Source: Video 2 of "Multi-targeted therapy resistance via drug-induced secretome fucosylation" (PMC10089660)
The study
The authors ask how targeted kinase inhibitors change the sugar modification of proteins secreted by cancer cells, and how this relates to drug response. To model a treated tumour in culture, they mix a small share (about 1%) of drug-resistant cells into a large pool (about 99%) of drug-sensitive cells and add the drug.

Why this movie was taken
It follows one such mixture as a 3D spheroid. Drug-sensitive H1993 human lung cancer cells carry CellTracker-Green; a gefitinib-resistant clone derived from them, H1993-GR, carries CellTracker-Red. The colours mark which population a cell belongs to. The spheroid is treated with 2 µM gefitinib, an EGFR inhibitor; the paper indicates imaging began after the spheroid had formed and settled. Live confocal imaging, single panel. The caption says within 24 h, but the printed clock runs from 00:00 to 48:00, apparently hours:minutes; this mismatch is unexplained. Scale bar 100 µm.

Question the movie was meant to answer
What happens to each of the two cell populations in the spheroid during gefitinib treatment?

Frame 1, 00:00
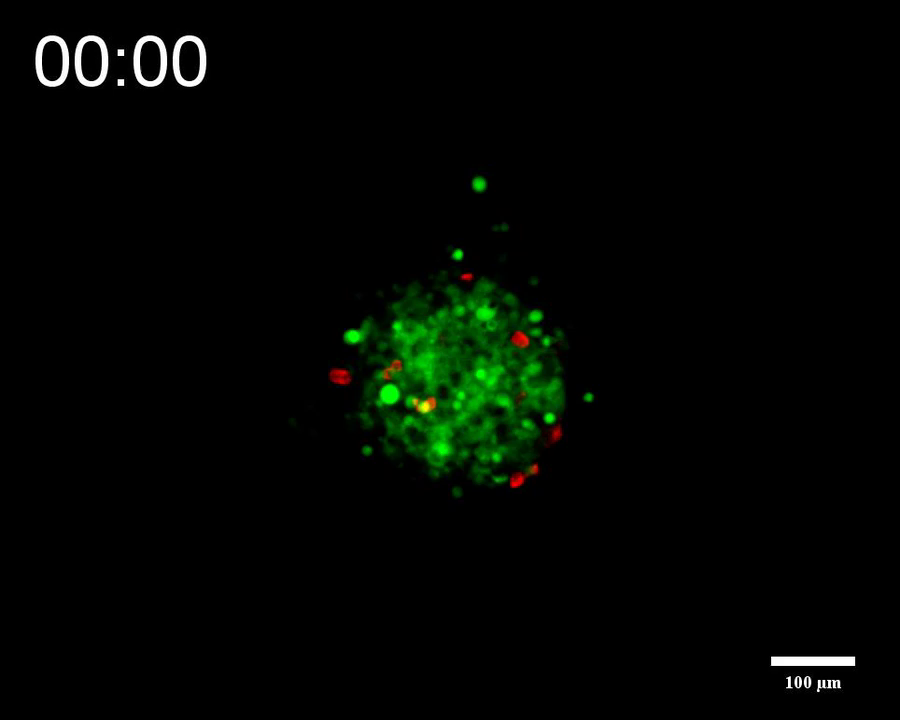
The spheroid is a mixed colony of lung cancer cells, held together by cell-cell adhesion, in which a few gefitinib-resistant H1993-GR cells live among many drug-sensitive H1993 parents. EGFR signalling feeds the ERK and AKT pathways that support growth and survival. How far H1993 leans on it is less obvious than the label suggests: other work lists the line as MET-amplified with wild-type EGFR and resistant to the related inhibitor erlotinib (PMC5056924), so sensitivity here may rest on EGFR and MET acting together. Gefitinib blocks the receptor's ATP site, so sensitive cells should stall or die, while the resistant clone should keep signalling or bypass the block. The experiment asks whether the rare clone gains ground as its neighbours fail, possibly helped by what they secrete. CellTracker dyes are trapped inside cells and passed to daughters, so they report lineage, but the signal also fades with division, export or leakage.

At the start, the sensitive cells form a cohesive, roughly round mass about 240 µm across, with dark gaps that may be nuclei, unlabelled spaces or cells out of the optical section. About ten resistant cells or small groups are scattered singly or in pairs, several at or just outside the rim. Some sensitive cells are bright and rounded, on the mass or detached from it; they are probably loosely attached, dividing or dying, which one frame cannot separate. One double-labelled spot probably marks two touching or overlapping cells. No drug response can be judged yet.

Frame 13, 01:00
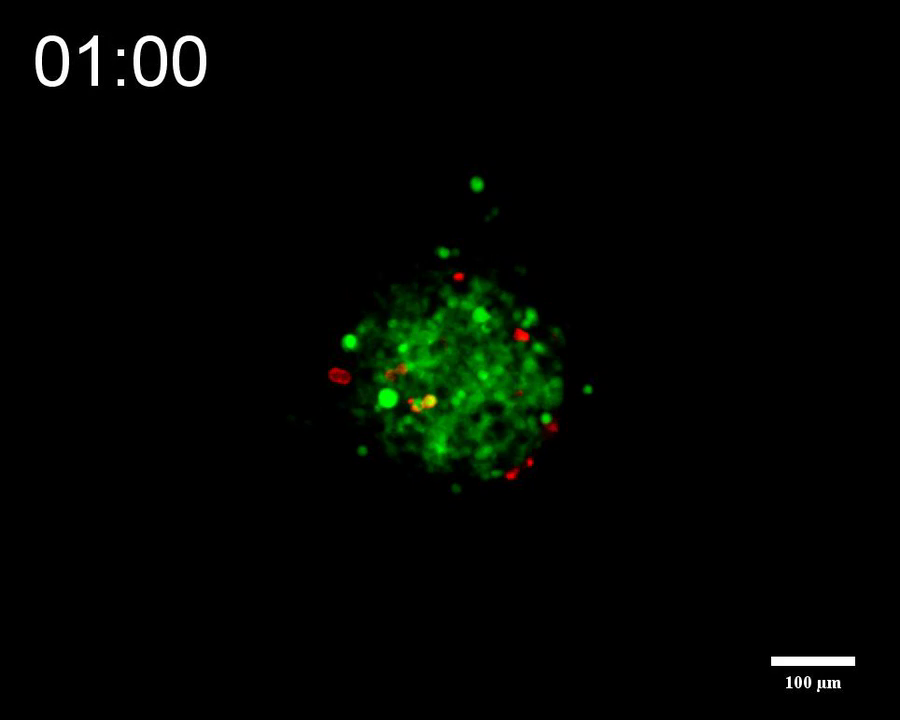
The spheroid stays cohesive through this first hour and neither population visibly gains or loses cells, but CellTracker-Green across the sensitive mass has already fallen by about a tenth. That is early for drug-driven death: in other EGFR-dependent lung cancer cells, gefitinib can silence the receptor within about an hour, but apoptosis usually follows many hours later. Dye export, leakage or bleaching is likelier so far. Intact sensitive cells do not mean that signalling is unblocked, and CellTracker cannot report it.

Cells at the rim shift by only about 5 to 15 µm, with opposite sides moving in opposite directions. This suggests a slight turn or rearrangement of the loosely held aggregate more than directed migration. The resistant cells remain scattered, with no convincing division. Those on one flank move slightly inward, while the doublet outside the mass hardly moves.

The double-labelled group separates into a round body carrying both dyes and a smaller mixed cluster beside it. Because that body keeps both labels as it moves, chance overlap, suggested earlier, is less likely. Close adhesion, engulfment, fusion or dye transfer are possible, and this single optical section cannot distinguish them.

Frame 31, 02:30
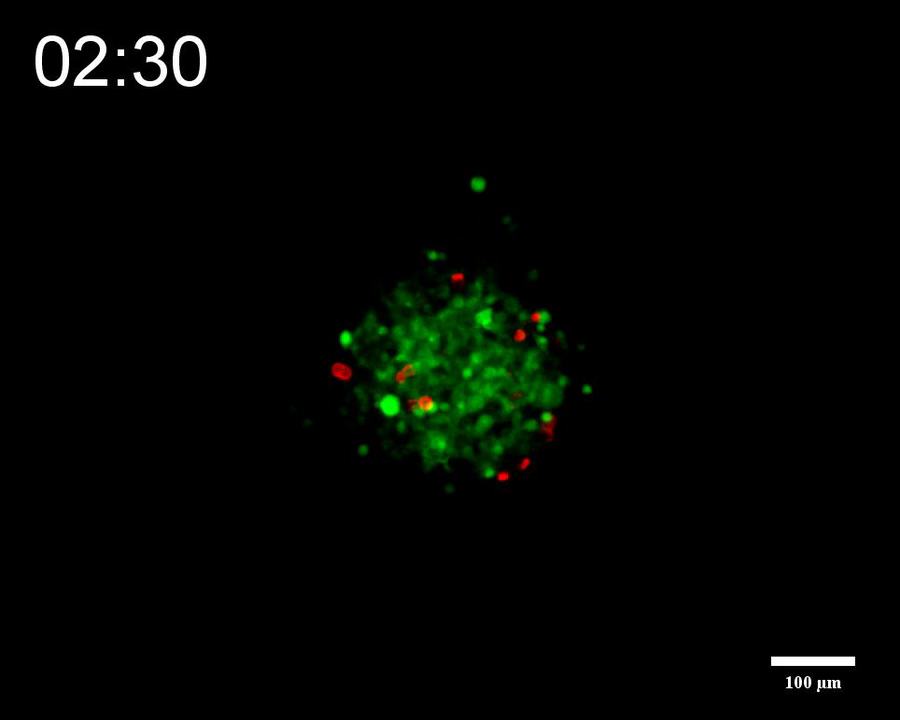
The spheroid remains a cohesive mass of nearly unchanged width, but its sensitive cells keep losing label: CellTracker-Green in the mass is down to about three quarters of its starting level after only two and a half hours. A sensitive cell detached from the mass has also dimmed, by about a sixth in two hours, so part of this is probably dye loss or bleaching common to sensitive cells; no sensitive cell is clearly seen to die. Within the mass, cells appear to slide past one another: resistant cells at the lower rim shift about 10 µm along it, while those at the top and outside the mass barely move. This fits local rearrangement better than the whole-aggregate turn suggested earlier.

On one flank, an elongated resistant body resolves into two, which move to about 28 µm apart. They could be daughters of a division, but no mitotic rounding is visible; a touching pair that separated, or a second cell entering the optical section, is equally plausible. It is not yet evidence of clonal growth.

The double-labelled body becomes dominated by CellTracker-Red, with CellTracker-Green now concentrated at one edge. This weakens my earlier case against overlap: a resistant cell pressed against, or sliding over, a sensitive neighbour now seems likelier than fusion.

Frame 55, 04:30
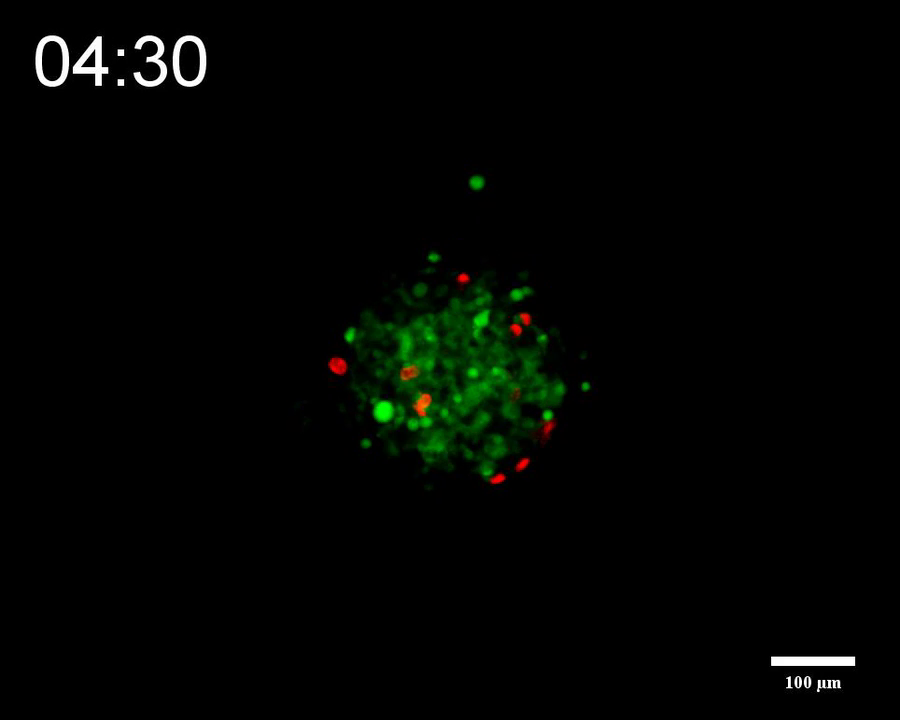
The resistant cells are moving and changing partners while the spheroid stays cohesive. The pair on the upper flank, which had separated to about 28 µm, draws back to about 16 µm, mainly as the outer cell moves toward its neighbour. A sensitive cell that touched the outer one slides some 40 µm along the rim over the same two hours. This looks like exchange of adhesive contacts, and leaves the pair's possible sister origin unresolved. Two resistant cells at the lower rim stay flattened along its surface, consistent with adhesion there, with no clear invasion or division.

The sensitive mass keeps its width but not its label: its CellTracker-Green has fallen smoothly to about 60% of the start, while CellTracker-Red in the resistant cells has not fallen. Discrete rounded cells stand out more at its thinning upper edge, perhaps because the haze around them is fading, perhaps because they are loosening contacts as EGFR signalling falls. A loss this early and this even suggests dye export, leakage or bleaching more than death.

The double-labelled body becomes two-lobed, and its CellTracker-Green edge first brightens, then fades. Such fluctuation favours shifting overlap over fusion, though some mixed label remains.

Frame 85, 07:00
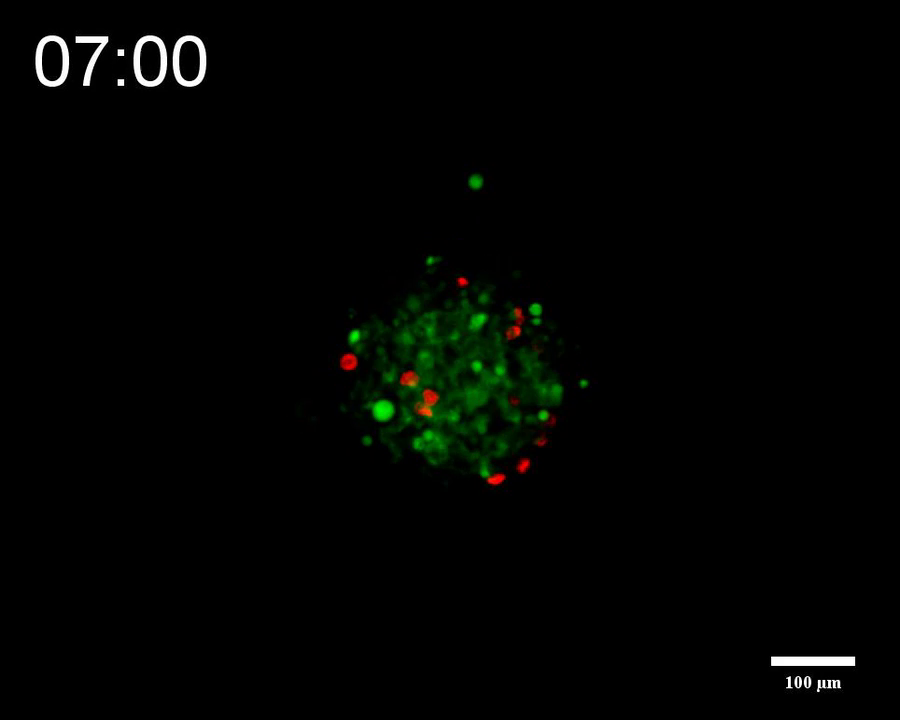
The cells keep rearranging, and the sensitive population has now lost about half of its label without visibly losing its structure. CellTracker-Green in the core is just under 50% of the start, having declined smoothly from the first images, while the bright detached sensitive cell has lost only a little over a quarter. Some of the fading is therefore shared by sensitive cells everywhere, but cells in the mass lose more, through faster dye export, thinning or early damage. The mass also looks sparser along its top; its core persists, so substantial killing is not evident.

The resistant cells show no clear expansion. The one outside the mass draws about 14 µm closer, mostly after 05:30, probably by its own motility or a pull through a contact we cannot see. Its dye now forms a ring around a dark centre, perhaps a nucleus or vacuole. On the upper flank, the resistant pair tightens into a chain. Beside it, sensitive material elongates, then appears as a round cell with a small satellite. That could be two neighbours slipping past, or blebbing. Lower on that flank, one resistant patch stretches, then resolves into two dim bodies about 28 µm apart. Because both fade, movement out of the optical section or fragmentation is as plausible as division.

The two-lobed inner body becomes a rounder resistant cell against a flatter, mixed-label one, further supporting contact or overlap over fusion.

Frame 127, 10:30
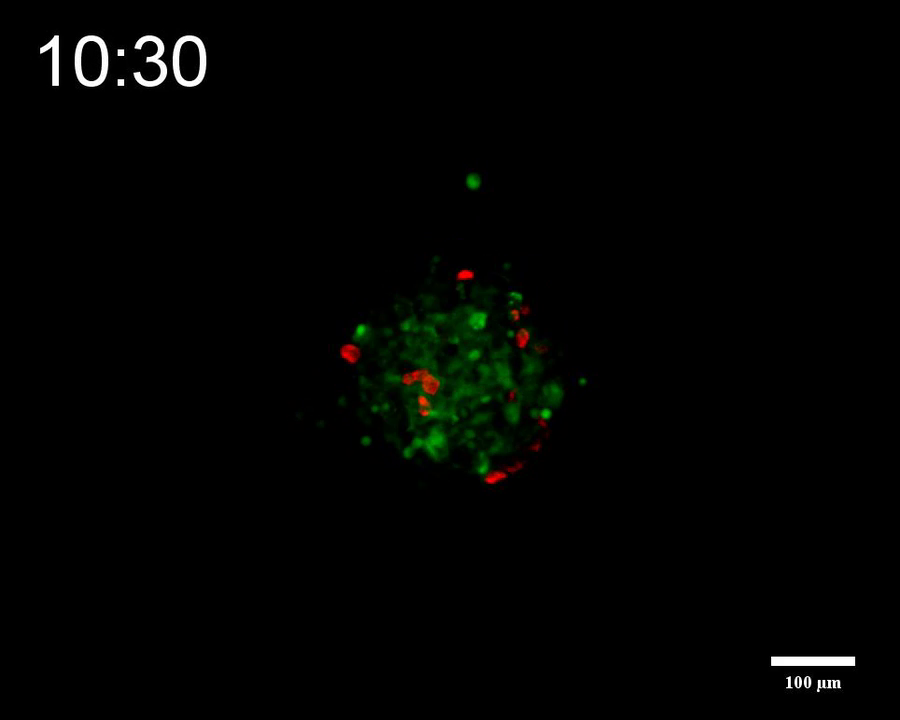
Sensitive cells at the rim now show the first changes that look like individual deaths, on top of a steady loss of label in the core, which is down to under 40% of its start although its structure persists. The large rounded cell on one flank stays bright until 08:30, loses about two fifths of its signal within half an hour, then its outline, and is gone by about 10:00. Having been rounded for hours, it was probably not in mitosis. So abrupt a dye loss, unlike the slow fade around it, fits membrane rupture, although flattening or leaving the optical section is possible. On the upper flank, another round sensitive cell and its satellite part to about 50 µm by 08:00, favouring separate bodies over blebbing; the cell later breaks into irregular pieces, resembling apoptosis. Two cells cannot establish a gefitinib effect without an untreated spheroid.

Inside the mass, the resistant cells join: one stretches while the other moves about 15 µm toward it, leaving a smaller mixed-label body behind, so motility and adhesion continue. At the lower rim, one resistant cell becomes thin, dim patches, through spreading, breakup or focal shift. Clonal expansion is not evident.

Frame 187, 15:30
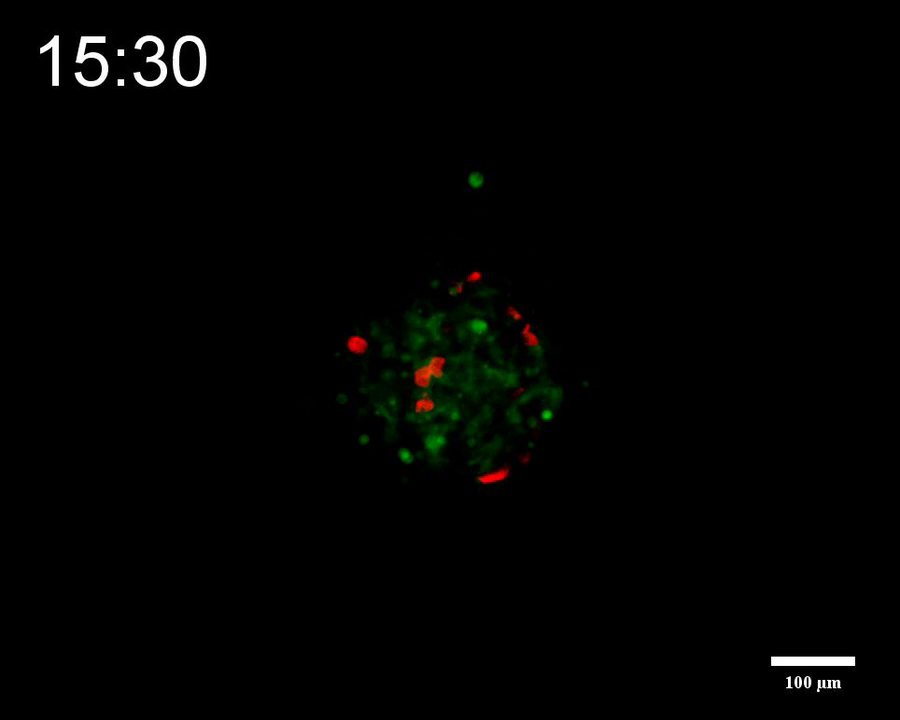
The sensitive population keeps losing label across the spheroid, continuing the even decline that began with the first images: the core is now at about a quarter of its starting CellTracker-Green. It dims gradually and opens into a looser mesh, although its width hardly changes. The detached sensitive cell loses only about a tenth over these five hours while the core loses a third, so bleaching alone is an unlikely cause; leaking membranes, thinning cells or dye export could contribute. Single-cell changes are sharper. The sensitive cell beside the outer resistant one vanishes between 13:30 and 14:30, and the irregular pieces on the upper flank disperse, supporting the earlier suspicion of apoptosis. A bright round sensitive cell also comes into view at the lower rim by 11:30, through rounding up or entry into the optical section. Gefitinib is a plausible cause of the losses, untested without an untreated spheroid.

Resistant cells persist and change shape. The inner group contracts into a compact cluster, and the lower-rim cell consolidates into one bright, elongated body about 37 µm long, making breakup of that cell less likely, although dim patches beside it fade. The top cell stretches into an arc, then leaves a small mixed-label piece about 28 µm behind: a shed fragment or separate cell, not clear division. These cells persist without visible expansion.

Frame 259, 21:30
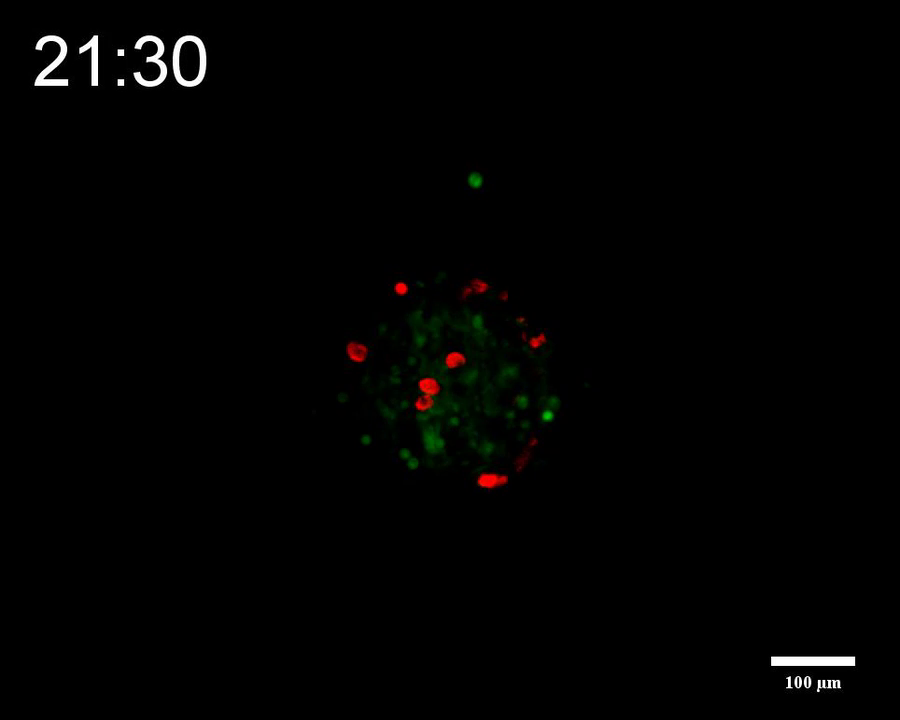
The sensitive population keeps declining while resistant cells persist and move. The sensitive core dims gradually, its mesh giving way to dim patches and small round bodies, and a once-bright cell in the upper core nearly loses its label. The detached sensitive cell stays bright, again arguing against bleaching alone. Shrinkage, apoptosis and dye leakage could all contribute, but no death marker distinguishes them.

The compact inner resistant cluster proves temporary: from 16:30 one cell pulls away, while the other moves to contact the third resistant cell. Their mixed tint clears as they separate, favouring overlap with sensitive cells over fusion. At the top, the small mixed-label piece rejoins its neighbour through a thin bridge, so my shed-fragment suggestion is less likely. On the upper flank, the chain breaks into dim pieces, through damage or focal shift.

A round resistant cell appears at the upper rim, faint at 20:30 and bright by 21:30. With no visible parent nearby, it probably entered the optical section, so it is not evidence of clonal growth.

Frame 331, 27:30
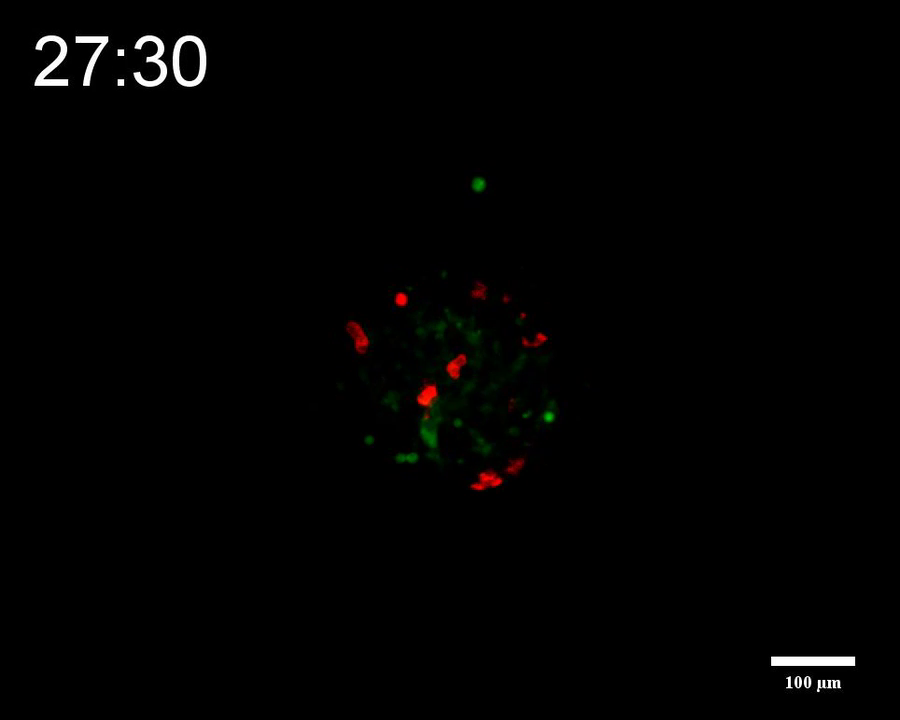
The sensitive population keeps declining: its core thins gradually to sparse strands and small dim bodies, at about a tenth of the starting label, while the detached sensitive cell stays bright, so bleaching alone still explains this poorly. Below the inner resistant cells, one sensitive patch persists and becomes a curved band, so the loss is uneven. Gefitinib-driven shrinkage and death are plausible, but without an untreated spheroid or a death marker they remain unproven.

The resistant cells still change shape. The outer one becomes two-lobed from 22:30, most clearly at 24:00, with no bright rounding just before; it then dims and spreads into two ragged arms around 25:00 to 26:30 and draws into a body about 40 µm long. It may be two adherent cells turning past each other, or one cell dividing or spreading. Of the touching inner pair, the lower loses its round outline after 22:30, and by 26:30 only one compact body with a small tail remains; overlap, focal shift or death of one cell could explain this. Their neighbour rounds up at 23:30, then becomes two-lobed. That could be division, but the lobes stay joined.

On the lower flank, the dim strand gathers into a compact body near the bright rim cell, so the earlier fading there was probably not cell loss. Clear clonal expansion is still absent.

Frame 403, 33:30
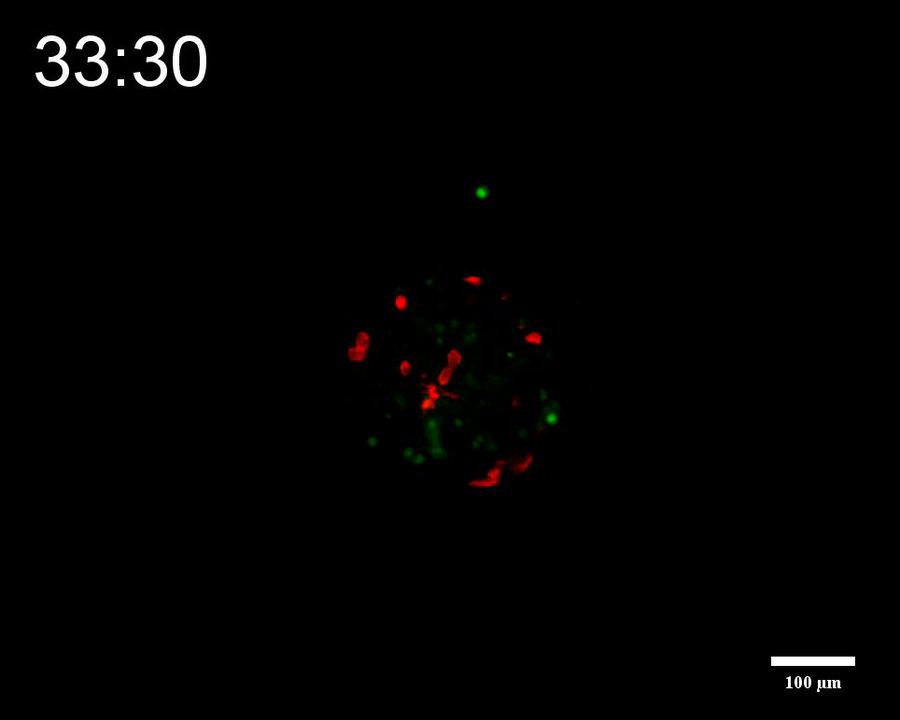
The resistant clone now shows its most division-like event, though not a clean one. The outer resistant body, dumbbell-shaped at 28:30, rounds into one compact, bright body about 25 µm across at 29:30, has two lobes again by 30:00, and is a joined pair at 33:30. Brief rounding followed by a pair could be mitosis, but two lobes had already shown before it and the pair covers much the same area afterwards. Two adherent cells overlapping for a moment fit as well, and no chromosomes are labelled. The inner two-lobed body also lengthens into two bodies about 25 µm apart, making its suspected division likelier.

Just below it, the compact resistant body spreads, extends thin processes and releases a small round body that moves about 40 µm away. Two overlapping cells could be separating, which weakens the earlier idea that one had died; division or fragmentation remain possible. Resistant cells at the lower rim spread toward each other, and the dim pieces on the upper flank consolidate into one bright cell, so damage there is less likely.

Meanwhile, the sensitive core's remaining strands resolve into small, dim, round bodies, consistent with shrinkage and apoptotic breakup. The detached sensitive cell stays bright but contracts, so it may be condensing too. Gefitinib's role still lacks an untreated comparison.

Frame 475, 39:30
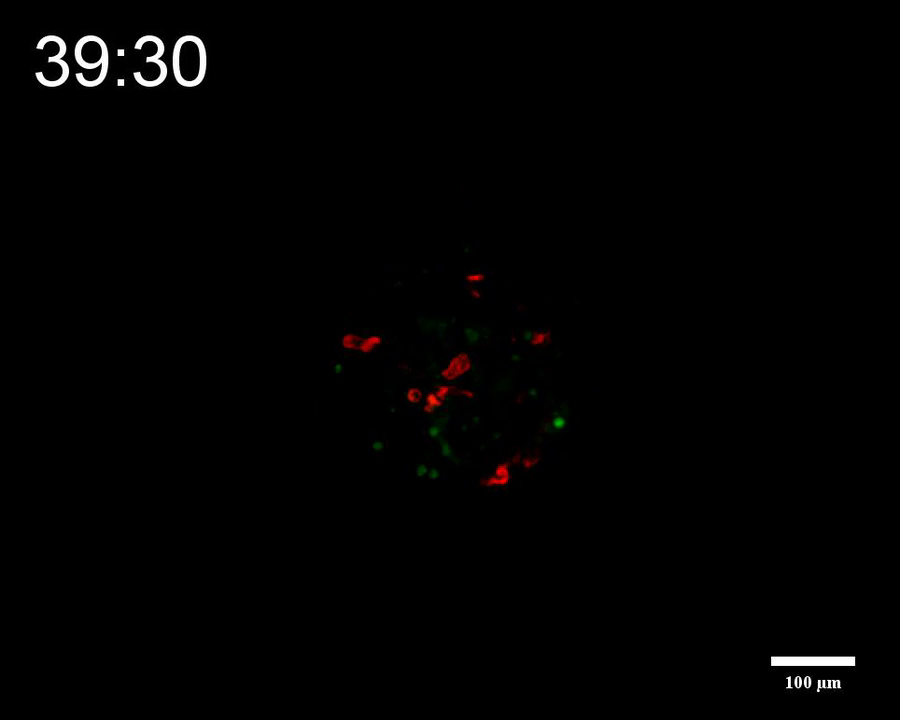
The resistant cells stay motile and change contacts, but their number does not visibly grow. The outer pair rotates and remains joined; each lobe thins or hollows, as two cells in contact would, sisters or not. The inner two bodies close up into one broad body by 38:30, which weakens my division reading there: they could be re-adhering daughters, overlapping cells, or one cell changing shape. The small round body returns some 30 µm toward its neighbours and becomes a ring, so an intact cell now seems likelier than a fragment.

The round resistant cell at the upper rim disappears between 35:30 and 36:30. Having also appeared abruptly, it probably left the optical section, though rupture is possible. The upper-flank cell turns dim and ragged after 37:30.

The sensitive core fades further. The detached sensitive cell ends up about 65 µm closer between 33:30 and 34:00, probably by passive drift, then dims over five hours, consistent with dying or leaving focus. It no longer serves as a bleaching reference; a flank sensitive cell still stays bright.

